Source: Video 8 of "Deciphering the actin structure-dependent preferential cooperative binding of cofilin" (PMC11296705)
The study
The authors use high-speed atomic force microscopy (HS-AFM) on purified proteins, with no cells, to follow the helical shape of single actin filaments and how it relates to binding of cofilin, an actin-binding protein that can sever filaments. They vary the nucleotide and how tightly filaments are held to the surface.

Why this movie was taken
It is one of several conditions compared. Rabbit skeletal muscle actin filaments lie loosely attached on a weakly positively charged lipid bilayer on mica (DPPC/DPTAP 90/10 wt%), in buffer with 300 nM human cofilin 1 and 0.5 mM ATP. There is a single panel and no fluorescent label: the image is surface topography, and in the usual AFM colour scale brighter means taller. The authors measure the heights of peaks along each filament and the distance between crossover points of the two strands (half helical pitch). Imaged at 2 frames per second; the printed clock is time since cofilin was added, 15.0 to 149.0 s. Scale bar 25 nm.

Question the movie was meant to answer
Do the height and helical spacing of the filaments change after cofilin is added, and if so where along them and when?

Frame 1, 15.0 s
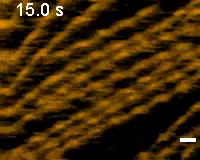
These are bare-looking actin filaments, each built of two strands of actin subunits wound slowly around each other. Where the strands stack, the filament stands tallest, so the beads along each filament report its twist: one bead per half helical pitch, about 36 nm in ordinary actin. Each subunit carries a nucleotide; filaments polymerised from ATP-actin hydrolyse it and release phosphate with age, and in other work cofilin prefers the resulting ADP subunits. Cofilin binds between neighbouring subunits along a strand, thickens the filament and overtwists it, shortening the half pitch to roughly 27 nm. Binding is cooperative, so clusters grow, and filaments often sever near the borders between bare and decorated stretches. Because the weakly charged bilayer holds these filaments loosely, they should be fairly free to rotate as their twist changes.

Fifteen seconds after cofilin was added, the filaments lie in a crowded, roughly parallel array, with bare bilayer in the gap beside it. Along the filament bordering that gap, beads sit roughly 35–40 nm apart by the scale bar, close to normal pitch. No stretch is clearly taller or more tightly beaded. Cofilin may already be bound sparsely, since single molecules would be hard to resolve here, but no sizeable cluster is evident.

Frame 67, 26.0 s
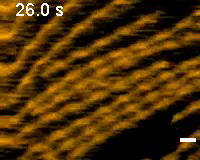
The filaments still hold a near-normal twist 26 s after cofilin was added. Beads on the filament bordering the gap, and on several neighbours, remain roughly 35–40 nm apart, and no stretch stands out as taller and more tightly beaded. The modest brightening is shared across the field and varies between scans, so it is not good evidence of decoration. Cofilin is probably still sparse, either searching for binding sites or bound in groups too small to change the helix measurably.

What changes is the layout. The loosely held filaments shift sideways, opening strips of bare bilayer between neighbours. Within the array, one filament now shows a distinct end beside such a strip, and the free end across the large gap has pulled back by about 40 nm. Either could reflect loss of a short terminal piece, but no break was caught and no cofilin-like stretch preceded these changes. Sliding or bending on the weakly charged bilayer is at least as likely, so I would not call this severing.

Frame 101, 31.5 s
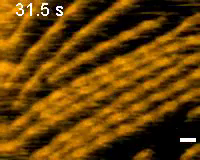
The filaments keep near-normal twist at 31.5 s and mainly rearrange sideways on the loosely binding bilayer. Along the gap-bordering filament, beads remain roughly 37–44 nm apart, with no run of taller, tightly spaced beads. All filaments look somewhat brighter and several smoother in this scan; a change shared this widely may be a height offset, so it does not show cofilin decoration. Sparse binding or small clusters could still be present.

The short filament above the main array separates from its neighbours, exposing bare bilayer, yet keeps a length of about 200 nm, which fits sliding without measurable loss of subunits from its ends. The free end across the gap advances and withdraws before ending farther back. The internal end noted at 26 s does not persist, so it was probably a transient gap or repacking, not a lasting break. Another short tip appears across the gap, but its origin is unclear: a shifting filament is as plausible as a severed fragment.

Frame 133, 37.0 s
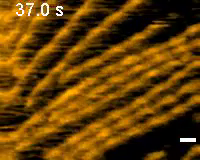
Cofilin may be starting its first cluster, although most filaments keep their bare-like twist at 37.0 s. On the array's upper edge, one crossover becomes the tallest feature at about 33.5 s and stays so through 37 s, whatever the overall height of the scan. At 35.5–36.5 s the crossovers on either side of it lie about 26–31 nm away. A local rise in height with a shortened pitch is what a small cofilin patch should give, but bare filaments also show occasional half pitches this short (36.8 ± 4.3 nm in other work, PMC4337605), and filaments crowd here, so this is only a candidate. Elsewhere, including along the gap-bordering filament, beads remain about 36–40 nm apart.

Most filaments, including the short piece across the gap, shift together by roughly 15–20 nm. Such a shared shift is probably stage or bilayer drift, so some end movements I earlier attributed to sliding may be drift too. The short filament above the array also moves independently: its lower end comes close to its neighbour, while its upper tip is streaked, probably because it wobbles during the scan. Its length, about 190 nm, is therefore not convincing evidence of subunit loss, and no severing is visible.

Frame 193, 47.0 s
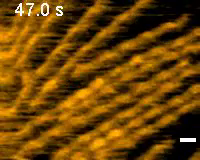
Cofilin now probably builds its first sizeable cluster, while most of the array keeps its bare-like twist. On the upper edge, the single tall crossover of 37 s gains a tall neighbour on one side by 37.5–39 s and one on the other by about 41 s, and all three persist to 47 s. Their spacings scatter between about 23 and 34 nm from scan to scan but average near 29 nm. The stretch is still the tallest feature when the whole image dims near 45 s, so a shared height offset does not explain it. One or two half helices added within about 7 s fits cooperative spread from a small patch. Deep in the array near the large gap, another tall spot becomes two beads, but these lie about 32–35 nm apart at 47 s, too close to bare spacing to call. Other isolated tall beads appear from about 46 s, one farther along the upper-edge filament and one at a filament end across from it, so several patches may be starting.

Elsewhere, the short filament keeps beads about 32–39 nm apart and a length near 190 nm, while most filaments drift together. The array blurs at 44–45 s but returns intact, probably after poor tip tracking rather than disassembly. No severing is visible.

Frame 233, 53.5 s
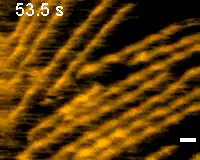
The upper-edge actin filament breaks between 52.0 and 53.5 s, the first convincing severing here. It was still continuous between its tall stretch and a second tall bead farther along. Now bare bilayer, about 60 nm long, separates two blunt ends, and the intervening piece is gone. The tall ends stand only slightly farther apart, so sliding alone does not explain the gap. The missing segment was lower than its neighbours, which fits a bare region between cofilin clusters, where mismatched twist strains subunit contacts. Two breaks near cluster borders could release such a piece, though I cannot resolve either cut, and tip force may have helped remove it.

The tall stretch deeper in the array now shows three beads about 30 nm apart, strengthening the case for local cofilin binding, although the third may partly have drifted into view. Most other filaments keep wider spacing. The short filament survives, but its lower bead has become taller, possibly early decoration.

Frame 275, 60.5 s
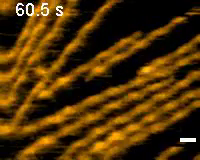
The upper-edge fragment left by the earlier break leaves the surface. Its tall, closely beaded stretch still lies at the array's edge at 55 s, streaks at its free end by 56 s, and is gone by 58 s, exposing a strip of bilayer. Streaking before rapid loss suggests that a piece at least 70 nm long came loose and was carried off, perhaps helped by the tip, rather than shedding subunits from its ends. Cofilin could favour this by cutting filaments into short pieces with fewer bilayer contacts, though no second cut is resolved. Across the break, the other tall bead persists at its filament's end.

Deeper in the array, the tall beads drift but keep about 30 nm spacing, while adjacent filaments hold about 34–38 nm, supporting locally confined cofilin overtwisting. The short filament's lower bead also stays tall, but its spacing is still 36–40 nm, so decoration there remains uncertain. The filament beside it pivots alongside between 56 and 58 s, keeping its length near 185 nm: loose attachment, not severing.

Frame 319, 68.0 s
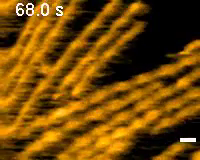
Cofilin probably extends its hold in the array beside the large gap, and the gap-bordering actin filament now appears to sever next to that region. On the neighbouring filament, the tall run grows from two prominent beads to four, still about 30 nm apart, as expected if the cluster spreads cooperatively along the helix. The gap-bordering filament is continuous at 64 s, but from about 65.5 s a short stretch of bilayer separates its blunt end from a taller remnant. A bare–decorated border could be the weak point, although crowding prevents a reliable pitch on the remnant.

The upper-edge filament's end retreats about 50 nm, advancing and withdrawing on the way; because it keeps its tall bead until 67 s, sliding explains this better than end loss. The paired short filaments pivot abruptly between 67 and 68 s. One keeps about 190 nm, while the other measures roughly 155 nm instead of about 185 nm after its tip looks kinked: possible terminal loss, though movement during the scan can distort length.

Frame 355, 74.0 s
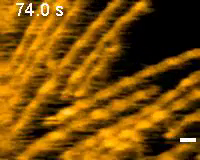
Cofilin probably continues cutting and loosening filaments, most visibly in the shorter of the paired filaments. That filament drops from roughly 155 to 115 nm between 68 and 69 s, then stays near 105–115 nm until 73 s, whereas its partner keeps about 190 nm. The stepwise loss supports the earlier suspicion of terminal loss and fits a detached piece better than steady depolymerisation, although tip force may contribute. At 74 s it looks kinked or broken near its outer end, but one scan cannot decide.

The severed gap-bordering filament swings and stays separate from its remnant. Beside it, the tall run keeps four beads about 29 nm apart, so this cluster is stable rather than visibly spreading. On the array's present upper edge, another filament shows tall beads about 31 nm apart near its inner end at 72–73 s, suggesting a new cluster; that end looks shorter at 74 s.

The old upper-edge filament wobbles out of view by 71 s; detachment and sliding remain indistinguishable.

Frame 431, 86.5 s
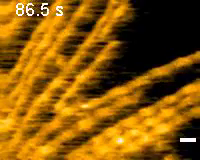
Cofilin probably continues breaking the loosely held filaments down. The shorter of the pair shrinks from about 100 nm to roughly 75–95 nm by 80 s and is gone from its place by 81 s, too quickly for gradual subunit loss. Detachment fits best, though a broad tall patch appears at 81–82 s where its inner end met the array, so it may first have swung onto its neighbours. Its longer partner is still about 170–190 nm at 84 s. In the 86.5 s scan its outer part is displaced onto the adjacent filament, leaving a blunt piece of about 135 nm; the same filament was continuous at 86.0 s after a similar displacement of its tip at 85.5 s, so a sideways jump partway through the scan is likelier than a break.

In the array, the tall run keeps its 27–30 nm spacing. The severed gap-bordering filament swings back against it, streaking at 80 s as it moves, and at 82 s shows two tall beads about 30 nm apart, suggesting cofilin has decorated it too. By 86.5 s tall beads span several filaments, though crowding may exaggerate this. The closed gap reflects movement, not demonstrated re-annealing.

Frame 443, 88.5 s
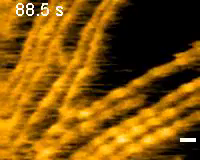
The longer short filament proves whole, so the gap along it at 86.5 s was movement rather than cofilin severing. It swings against its neighbour by 87.0 s, and by 88.0–88.5 s it runs alongside as one continuous strand, about 190 nm to the edge of view. A loosely held filament that jumps sideways partway through a scan appears as a blunt piece plus a displaced outer stretch; rapid re-annealing is less likely. The small steps now seen near the outer end of the long filament across the gap could arise the same way.

Cofilin decoration in the array is better supported. As filaments separate more clearly, tall beads line up on at least two adjacent filaments about 28–30 nm apart and persist throughout the interval. Their shortened pitch fits overtwisting on each filament, so crowding alone is a weaker explanation. No new severing is visible.

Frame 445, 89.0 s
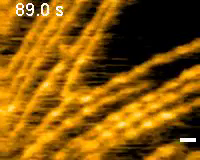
Cofilin's hold on the array beside the large gap looks unchanged over this half second, but its extent is clearer: three adjacent filaments, not just two, carry runs of tall beads about 27–32 nm apart. The third run was already faintly present at 88.5 s, so this is probably better resolution rather than new binding. Beads also sharpen on filaments elsewhere, so the brighter peaks alone do not show added cofilin.

The long filament across the narrow strip of bilayer keeps about 35–38 nm between most crossovers, close to bare actin. Overtwisting therefore remains local, as expected if cofilin spreads cooperatively from established clusters rather than coating all filaments evenly.

Most of the field shifts together by roughly 20 nm, probably stage or bilayer drift, which also brings filament pieces into view. The steps near the long filament's outer end vanish, supporting movement during the scan rather than breaks. No new severing is visible.

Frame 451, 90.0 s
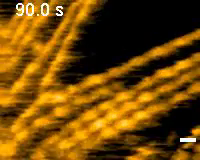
Cofilin's clusters keep their twist and position over this second, with no clear growth and no new severing. The three adjacent filaments still carry tall beads about 28–32 nm apart, and these runs survive a shared shift of roughly 35 nm, mostly between 89.5 and 90.0 s, which is probably drift.

The neighbouring filaments act as an internal comparison. The long filament beside the large gap keeps crossovers about 36–38 nm apart. So does the shorter filament next to it, with a free end, although some of its beads are rather tall. Height alone therefore does not identify cofilin here; the shortened pitch is the stronger sign. Overtwisting a few tens of nanometres from normally twisted filaments argues against image distortion, and fits cofilin spreading along a filament rather than across to its neighbours.

The short filament's free end stays within about 10 nm of its earlier position relative to the array. The piece outside the array looks ragged and streaked, probably because it moves during scanning, so I cannot call it fragmentation.

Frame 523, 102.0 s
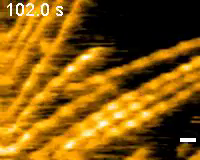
Cofilin extends its established clusters along the filaments, crossover by crossover, and probably gains a second group. On the middle filament of the three-filament cluster, the crossover next to the tall run already sits about 29 nm away but is lower at 90 s; between about 97 and 102 s it rises to match the cluster's core. On the lower filament, a new crossover joins the run about 28 nm beyond its end from 96–98 s. Beyond both borders, half pitches remain about 34–37 nm. This stepwise spread with twist change leading height fits cooperative growth from the cluster edge; supertwist one half helix ahead of a cluster is known from other work (PMC4337605).

The actin filament bordering the large gap, opposite that cluster, loses its outer end from view. It reaches the image edge until about 92 s, ends just inside it at 94 s, then is at least 40–50 nm shorter by 96–98 s as it swings toward the array. Terminal loss by severing is plausible, but sliding inward is not excluded. By 102 s it carries two very tall beads about 28 nm apart near its end, suggesting a new cluster, though this rests mainly on one scan. The neighbouring long filament stays low, its crossovers mostly 34–41 nm apart, so a shared height offset alone does not explain them. Its inner part leaves its former line between 94 and 96 s; breakage or rearrangement could explain it, and crowding hides which.

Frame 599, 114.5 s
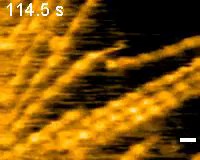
Cofilin keeps spreading along the array's filaments and very probably severs the long filament beside one of its clusters. On the middle filament, the next two half helices shorten from about 35–36 nm to about 30 nm between roughly 103 and 110 s, while their crossovers stay lower than the core, so twist again seems to lead full height. The whole filament also slides about 20 nm meanwhile.

The long filament abruptly loses about 50 nm at its inner end between 106.5 and 107.5 s, leaving a tall, blunt end that stays. Its outer crossovers move only about 5–8 nm, so sliding cannot account for the loss. The half helix nearest the new end is already short, about 29 nm, at 105.5–106.5 s; by 108.5 s a second one has shortened from about 38 to 30 nm and the crossovers there are taller, while the outer half helices stay near 35–42 nm. The cut therefore lies beside a small cluster; in other work about 80% of cuts fall within one half helix of a cluster border (PMC4337605).

The filament with two tall beads at 102 s shows three by 104 s, about 28–32 nm apart through 114.5 s, so that cluster no longer rests on one scan. The shorter filament beside the long one swings onto the array, and between 112 and 114.5 s its end retreats about 60 nm while an inner tall bead stays put, which favours terminal loss, although the missing piece could be hidden in the array.

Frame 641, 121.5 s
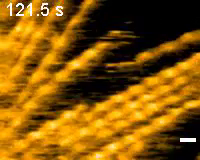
Two cofilin clusters meet on the array's upper filament without breaking it, and a decorated filament probably docks alongside. Between the upper filament's two tall runs, one last long, low half helix stays near 36 nm until about 118 s; by 120–121.5 s it measures about 30 nm and the trough there has risen. Clusters can thus close a bare gap instead of severing it. The older runs on the other filaments keep spacings of about 25–32 nm.

At 120.0 s the array's lower flank is mostly bilayer with a vague, streaky smear, but by 121.5 s a filament at least 170 nm long lies there, with about seven tall beads 26–30 nm apart. So regular a pitch over that length, appearing within 1.5 s, suggests the filament arrived already overtwisted rather than being decorated in place. It may be the mobile material that produced the smear, or have slid in from outside the view.

The filament with three tall beads across the gap keeps roughly 28–30 nm there, while its tip still flickers. The severed long filament's inner end looks about 45 nm shorter, but it thinned similarly at 119 s and returned by 120 s, and faint streaks still mark its path. Wobbling of a loose end is likelier than another cut.

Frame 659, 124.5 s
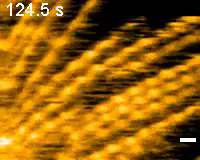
A second long, cofilin-decorated actin filament probably settles into the gap between the three-bead filament and the main array. At 123.0 s this strip is mostly streaked bilayer; by 123.5 s a filament crosses it, streaky at first, and by 124.5 s it spans about 300 nm, with beads averaging roughly 29 nm apart along most of its length. As with the filament at 121.5 s, cofilin could hardly decorate so much in place that fast, so it probably arrived already overtwisted. The array's upper-edge filament stays put, arguing against peeling from there; entry from solution or from outside the view remains possible.

The neighbouring long filament's inner end returns as a tall blunt tip at 122.0 s, blurs, and returns again at 123.0 s, which confirms wobbling rather than severing. Established clusters keep about 26–30 nm spacing, and the lower docked filament stays attached. No new break is visible.

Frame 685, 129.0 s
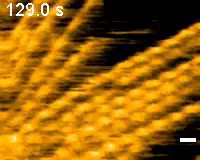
The loosely held filaments pack against the established array, and their own spacing patterns travel with them. The long decorated filament that settled at 124.5 s and the severed long filament, now the shorter strand lying between it and the array, streak and rearrange between 125 and 127.5 s, resolve at 128.0 s, and by 129.0 s lie closely side by side. Much of the strip of bilayer between them and the array is now filled. The settled filament keeps beads about 27–31 nm apart. The severed one follows a continuous path at its outer side and at first still shows its mixed pattern, near 28–30 nm toward its cut end and about 35–40 nm farther out, so cofilin's overtwist stays confined to part of that filament. Weak bilayer attachment lets them slide, and contact with neighbours may steady them.

The filament with three tall beads swings away from the array, toward the crowded filaments opposite. Its tip looks about 25 nm shorter but is heavily streaked, so wobbling explains this better than severing. The older clusters keep their short pitch, and the lower docked filament again shows beads about 27–32 nm apart. No clear break is visible.

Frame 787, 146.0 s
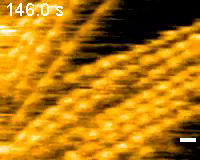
The three-bead actin filament probably pivots onto the array, its decorated stretch with it. It is still distinct and about 190 nm long at 131.5 s; at 132.0 s it is gone from its place and a filament instead runs obliquely onto the array's upper edge. Loss and appearance within half a second fit one loosely held filament swinging over better than one leaving as another arrives, though the newcomer merges with its neighbours and its length cannot be checked. It looks broken and ragged at 136 and 137.5 s but lies continuous along the edge at 137 and 138 s, so movement during scanning explains this better than severing. By 146.0 s its clearest beads are about 26–30 nm apart.

Opposite the array, the crowded filaments gain tall beads that strengthen from about 135.5 s and, where resolvable at 146.0 s, lie about 30 nm apart. Cofilin decoration has probably spread there too, though stacked filaments could add height. The adjacent long filament stays lower, with spacings mostly about 32–36 nm, so it remains largely bare-like or only partly overtwisted. Established clusters keep their shortened pitch.

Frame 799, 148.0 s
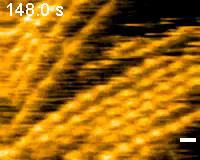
Cofilin-decorated actin filaments mainly repack over these two seconds, with no clear new decoration or severing. At 146.0 s a cleft partly separates the upper members of the array from the rest. The filaments shift and blur at 146.5 s, then close the cleft by 147.5 s and lie as evenly spaced, parallel strands. Beads on the better-resolved upper and lower filaments remain about 27–32 nm apart at 148.0 s, so the overtwist survives sliding, as expected if bound cofilin holds it in each filament.

The outermost filament stays loosely attached. It looks ragged at 147.0 s, is continuous along the array at 147.5 s, then appears as displaced, streaked pieces at 148.0 s with bilayer exposed beneath it. That recovery makes movement during scanning likelier than severing, though the final scan alone cannot exclude a break. The long filament opposite remains lower and smoother, so decoration is still uneven between neighbours.

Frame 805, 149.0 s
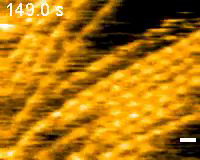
The outermost actin filament stays loosely held rather than being severed: its displaced pieces at 148.0 s become a nearly continuous strand by 149.0 s, still streaked toward its outer end and separated from the array by a narrow strip of bilayer. The array's upper filaments swing outward while its lower edge moves much less, opening a cleft near one end, so this is repacking rather than shared drift alone. Their better-resolved beads remain about 26–30 nm apart, so cofilin's overtwist persists as neighbours shift. The long filament opposite stays lower and smoother; its new kink rests on one scan and could be movement.

Over the movie, tall, short-pitch stretches first appeared on one filament at about 33–41 s and now occupy most of the resolvable array. Clusters grew in place half helix by half helix, seen best between about 90 and 122 s, and already decorated filaments apparently arrived as well. Decoration remains uneven between neighbours, and few breaks were resolved well enough to locate at cluster borders.

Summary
Each actin filament is a slow two-stranded helix, so the spacing of its height peaks reports its twist. In other work, cofilin binds cooperatively, overtwists the helix and promotes severing near cluster borders (PMC4337605). At 15 s, resolvable filaments kept a bare-like half pitch of roughly 35–40 nm. On the array's upper edge one crossover turned tall at about 33.5 s, a second by 39 s and a third by 41 s, averaging near 29 nm apart: probably the first cofilin cluster growing. The clearest early break came between 52.0 and 53.5 s, when a lower segment disappeared between two tall stretches; one fragment then left the surface by 58 s. By 89 s three adjacent filaments carried short-pitch runs. From about 90 to 122 s these runs extended along their filaments half helix by half helix, and on one filament two runs met without a break. At about 107 s a long filament lost roughly 50 nm beside a small cluster. Around 121.5 and 123.5 s, long filaments appeared within seconds with their pitch already short, probably decorated before arrival. By 149 s, the short pitch occupied most of the resolvable array. Loose attachment allowed filaments to slide, wobble and repack throughout, so several apparent breaks were only movement.

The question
Largely answered for spacing, less so for height. Half helical pitch shortens from about 35–40 nm (15–33 s) to about 26–31 nm, first on one upper-edge stretch (33.5–41 s), then in runs beside the large gap (53–68 s), on three adjacent filaments (87–90 s), outward along those filaments (90–122 s), and across most of the resolvable array by 149 s. These stretches are also taller than neighbours within the same scan, but crowding and shared height offsets prevent a reliable measure of absolute height. The change is uneven: the outer part of the severed long filament kept about 35–42 nm until at least 123 s, and a filament opposite the array stayed low with about 32–36 nm at the end. Growth in place is established for the three-filament cluster; elsewhere filament arrival and drift obscure it. Cofilin itself is not directly seen, and there is no cofilin-free control here.

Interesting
1. Overtwisted filaments pack side by side, keeping their pitch while sliding (121.5–149 s). Cofilin may favour lateral association, or crowding and the bilayer may suffice. I am confident in the packing, not its cause. Test: compare packing of bare and predecorated filaments at equal density, varying salt and bilayer charge.

2. Normally twisted stretches persist tens of nanometres from overtwisted ones, both between neighbours and along one filament (88.5–123 s). This could reflect different nucleotide states or chance cluster nucleation. The contrast is fairly secure; the reason is unknown. Test: repeat with uniformly ADP- or ADP-phosphate-bound filaments, matched for age, and compare when clusters start.

3. Shortened pitch seems to run ahead of height. On the middle filament of the cluster, half helices next to the tall run were about 27–30 nm long for seconds or longer while their crossovers stayed lower (90–97 and 108–120 s). Cofilin may be binding helices already overtwisted by the neighbouring cluster, as known for the pointed-end side (PMC4337605), or sparse binding may twist before it thickens. Confidence is moderate, because crowding affects height and polarity is unmarked. Test: mark polarity with myosin heads and time pitch against height on isolated filaments, with labelled cofilin.

